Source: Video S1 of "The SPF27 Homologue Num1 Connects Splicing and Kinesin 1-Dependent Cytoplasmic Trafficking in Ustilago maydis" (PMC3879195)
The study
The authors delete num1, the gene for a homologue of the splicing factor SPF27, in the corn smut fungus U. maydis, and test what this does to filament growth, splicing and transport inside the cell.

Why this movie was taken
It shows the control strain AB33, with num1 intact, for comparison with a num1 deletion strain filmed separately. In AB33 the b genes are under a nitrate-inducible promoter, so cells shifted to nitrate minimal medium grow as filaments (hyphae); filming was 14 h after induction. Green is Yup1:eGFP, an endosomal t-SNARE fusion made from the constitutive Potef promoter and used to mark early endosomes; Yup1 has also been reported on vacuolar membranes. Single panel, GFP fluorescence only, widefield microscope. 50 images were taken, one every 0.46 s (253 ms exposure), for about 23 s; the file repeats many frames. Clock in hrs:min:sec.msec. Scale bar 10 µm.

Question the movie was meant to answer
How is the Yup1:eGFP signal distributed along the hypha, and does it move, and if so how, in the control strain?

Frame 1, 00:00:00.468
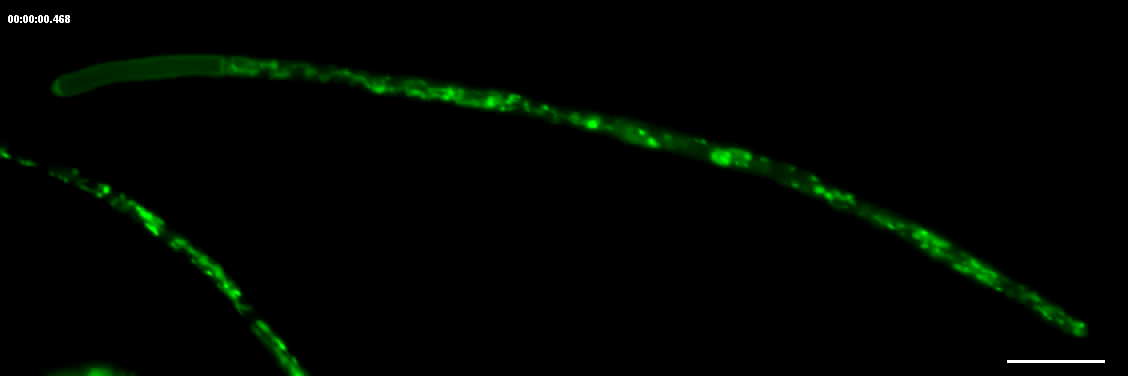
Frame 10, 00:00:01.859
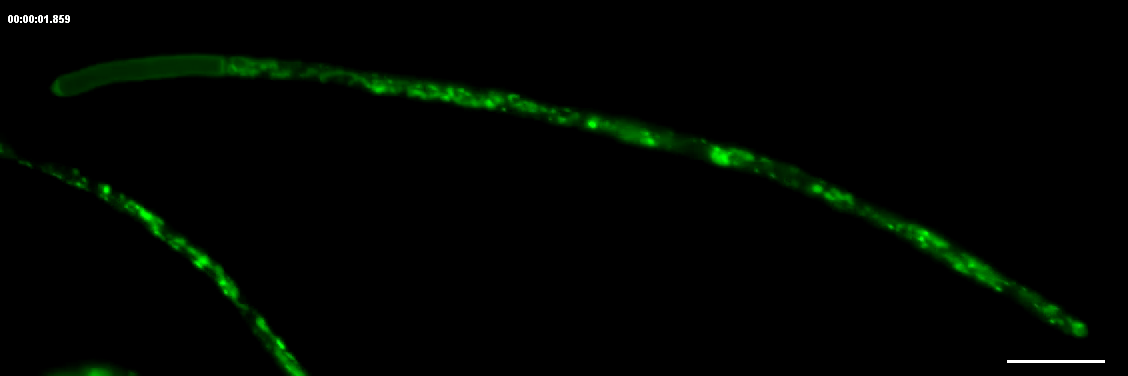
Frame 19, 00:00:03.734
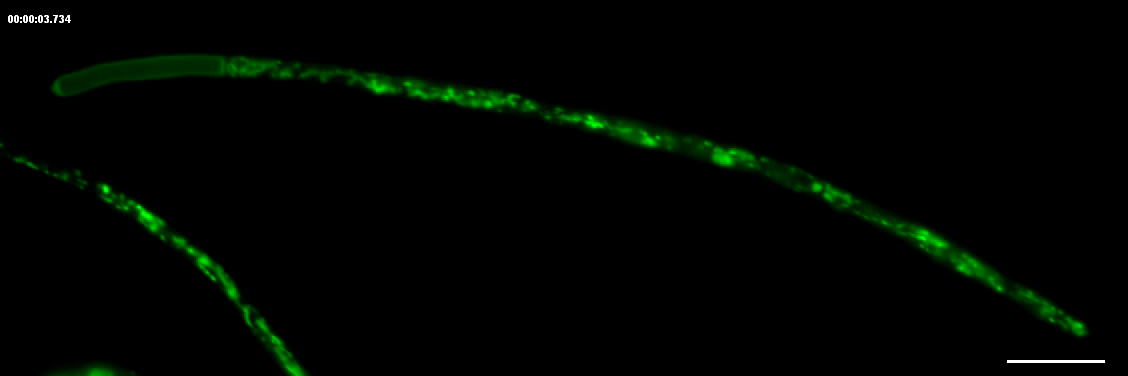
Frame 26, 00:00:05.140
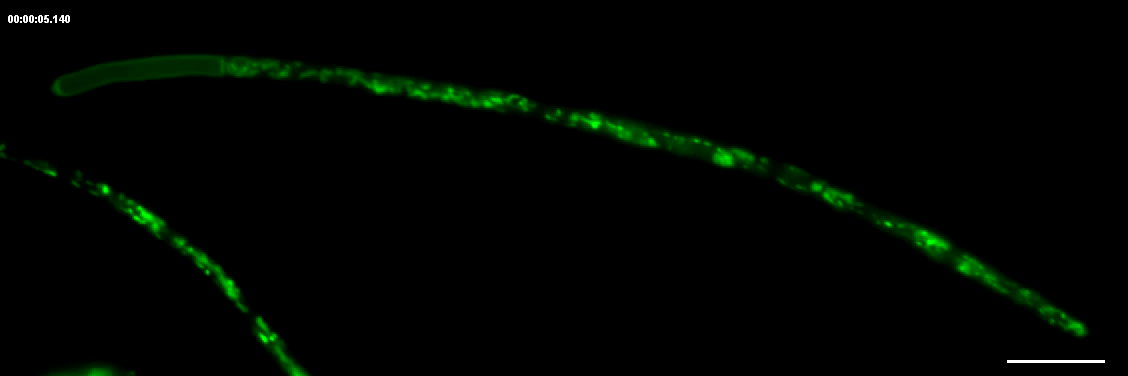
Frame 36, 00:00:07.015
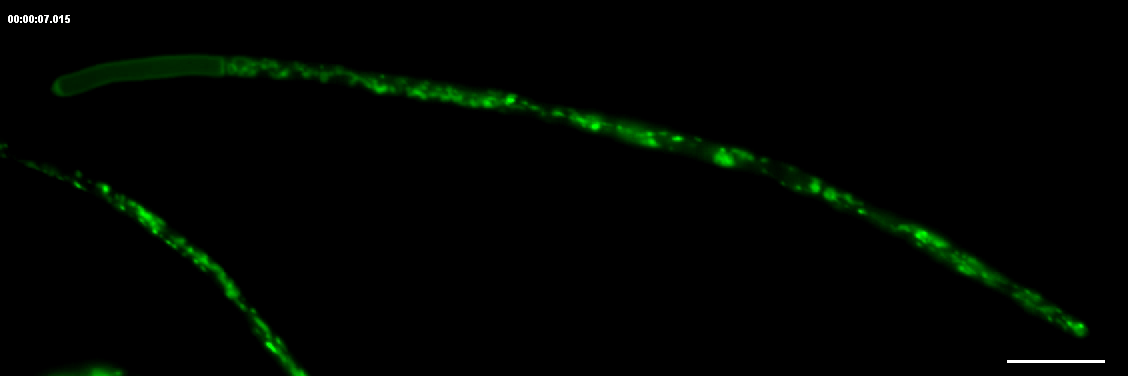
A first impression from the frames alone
Endosome-rich stretches keep fixed addresses while their contents change within seconds. Seen: bright stretches and sparse stretches recur at the same places along the hypha from 0.5 to 22.2 s (rear patch, mid-hyphal site, persistent clump, cluster tipward of it, subapical pair, tip patch), although spots enter, leave and rearrange between images. Inference: the hypha has preferred holding sites with roughly balanced arrival and departure, set by large organelles, local microtubule ends or overlaps, or local detachment of motors. The alternative is fixed Yup1-positive vacuoles, made more visible by expression from Potef, with mobile endosomes passing over them. This matters for the deletion comparison, because the control itself already has much clustered, stationary signal.

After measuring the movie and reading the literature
Fixed bright patches with endosomes running past them
In one control fungal filament, and in part of a second, much of the endosome-marker glow sits in patches that keep their place and mostly their shape for 22 seconds while small endosomes run past; what the patches are was not tested.

What cannot be tested comes first: these files contain no vacuole dye, second endosome marker or bleaching experiment, so what the fixed patches are, and whether they exchange slowly, remains open.

A hypha of the corn smut fungus carries small early endosomes that run both ways along microtubules. The first reader saw that the Yup1 marker is also concentrated in stretches that stay put, and proposed holding sites whose contents change within seconds.

The fixed addresses are real in this hypha. Among 47 unique, drift-free images, the end profile matches the start with r = 0.88, against at most 0.30 for shifted profiles, and 13 of 15 peaks recur within half a micrometre, against 3.2 by chance.

The rapid change of contents mostly is not. With smooth haze removed, the pattern inside 14 of 14 patches still correlates 0.64-0.87 after 9.4 s. Simulated patches exchanging every 2-5 s reach at most 0.19, or 0.61 if newcomers land on fixed sub-sites, and those flicker more (CV 0.23-0.30) than the real ones (0.07-0.18 in 10 of 10). In the stretch around the main clump, lobed bodies keep their outlines while spots pass beside them; the first reader probably saw these layers superimposed.

Several measurements limit this. Patches resemble one another, so only 10 of 14, and 4 of 7 in a second hypha, clearly beat that comparison; 6 of 13 dim troughs are also stable; and exchange with a 30 s dwell into fixed sub-sites fits. One cluster gains about a third of its signal, and one bright spot turns back beside the main clump. So some exchange occurs, and slower exchange is not excluded.

Late endosomes or vacuoles are the likeliest identity, by inference. In the same fungus static Did2 spots take up FM4-64 and were assigned to them, and Rab7 and Prc1 are mainly static (PMC5415202). Rrm4, which rides early endosomes, shows much less fixed signal in the single control movie, but that movie bleaches to 28%. Parked endosomes remain the main rival: Rrm4 clusters are fixed in the deletion strain.

The source paper's Fig. 6B already plots this hypha's kymograph with its vertical bands, and reads such lines as pausing organelles; it does not say how much control signal is fixed. Its 92% motility figure counts endosomes and does not conflict with a large fixed layer. The practical caution is that non-motile signal in the deletion strain should be compared with a control that has fixed signal too. This is ordinary biology, visible in print; fast exchange sites are not supported.

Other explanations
1. Exchange sites turning over in seconds (first reader). For: a reversal beside the clump, late gain at s~790. Against: 14 of 14 patches above the 2-5 s simulations, even with fixed sub-sites. About 0.05 as main cause; minority exchange is likely.
2. Slow exchange (about 30 s or more) or parked clusters of early endosomes. For: fits correlation and CV if sub-sites are fixed; paper reads vertical lines as pausing organelles; Rrm4 clusters are fixed in the deletion strain. Against: little fixed Rrm4 in the one control movie; plus-ends mainly toward the poles, though minus-ends and bundles were not mapped here. About 0.3.
3. Artefact or haze. Against: duplicates removed, no drift, haze-filtered pattern persists, the most open gaps change in the same images (0.25-0.28 at 20.7 s). Haze does inflate the fixed fraction. About 0.05.

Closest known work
Nearest: PMC5415202 (opened, passages): in AB33-derived hyphae Did2-Gfp shuttles and also accumulates in distinct static spots, FM4-64 positive and called late endosomes or vacuoles; Rab7 and Prc1 mainly static; tracks classed processive, corralled or static. Same: fixed plus moving endosomal signal. Differs: marker; no persistence measure in the passages read. Left as new: only the persistence numbers for Yup1 in one control hypha.
PMC4466420 (opened, passages): static signals scored as vertical lines; FM4-64 labels shuttling endosomes, then vacuoles; Upa1 labels shuttling units, not vacuoles.
PMC4148197 (opened, passages): Yup1 organelles are early endosomes, which usually pause before rebinding dynein; fixed hyphal patches not treated in those passages.
PMC5476193 (opened, passages): early endosomes evenly distributed without space-specific regulation; differs from patchy Yup1 here.
PMC4895713 (listing only, not opened).

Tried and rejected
Mean, maximum and median-subtracted kymographs; shift nulls for profile and peaks; per-patch persistence raw and haze-filtered; between-patch null; exchange simulations with random and fixed sub-sites; variance budget; second hypha; S2-S4. Rejected: duplicates, drift, saturation as causes. Narrowed after a check: my first simulation allowed only random re-positioning and overstated the evidence against exchange; slow exchange with fixed sub-sites survives. Not done: automated tracking and a reversal-site count (dense spots, 0.46 s sampling).

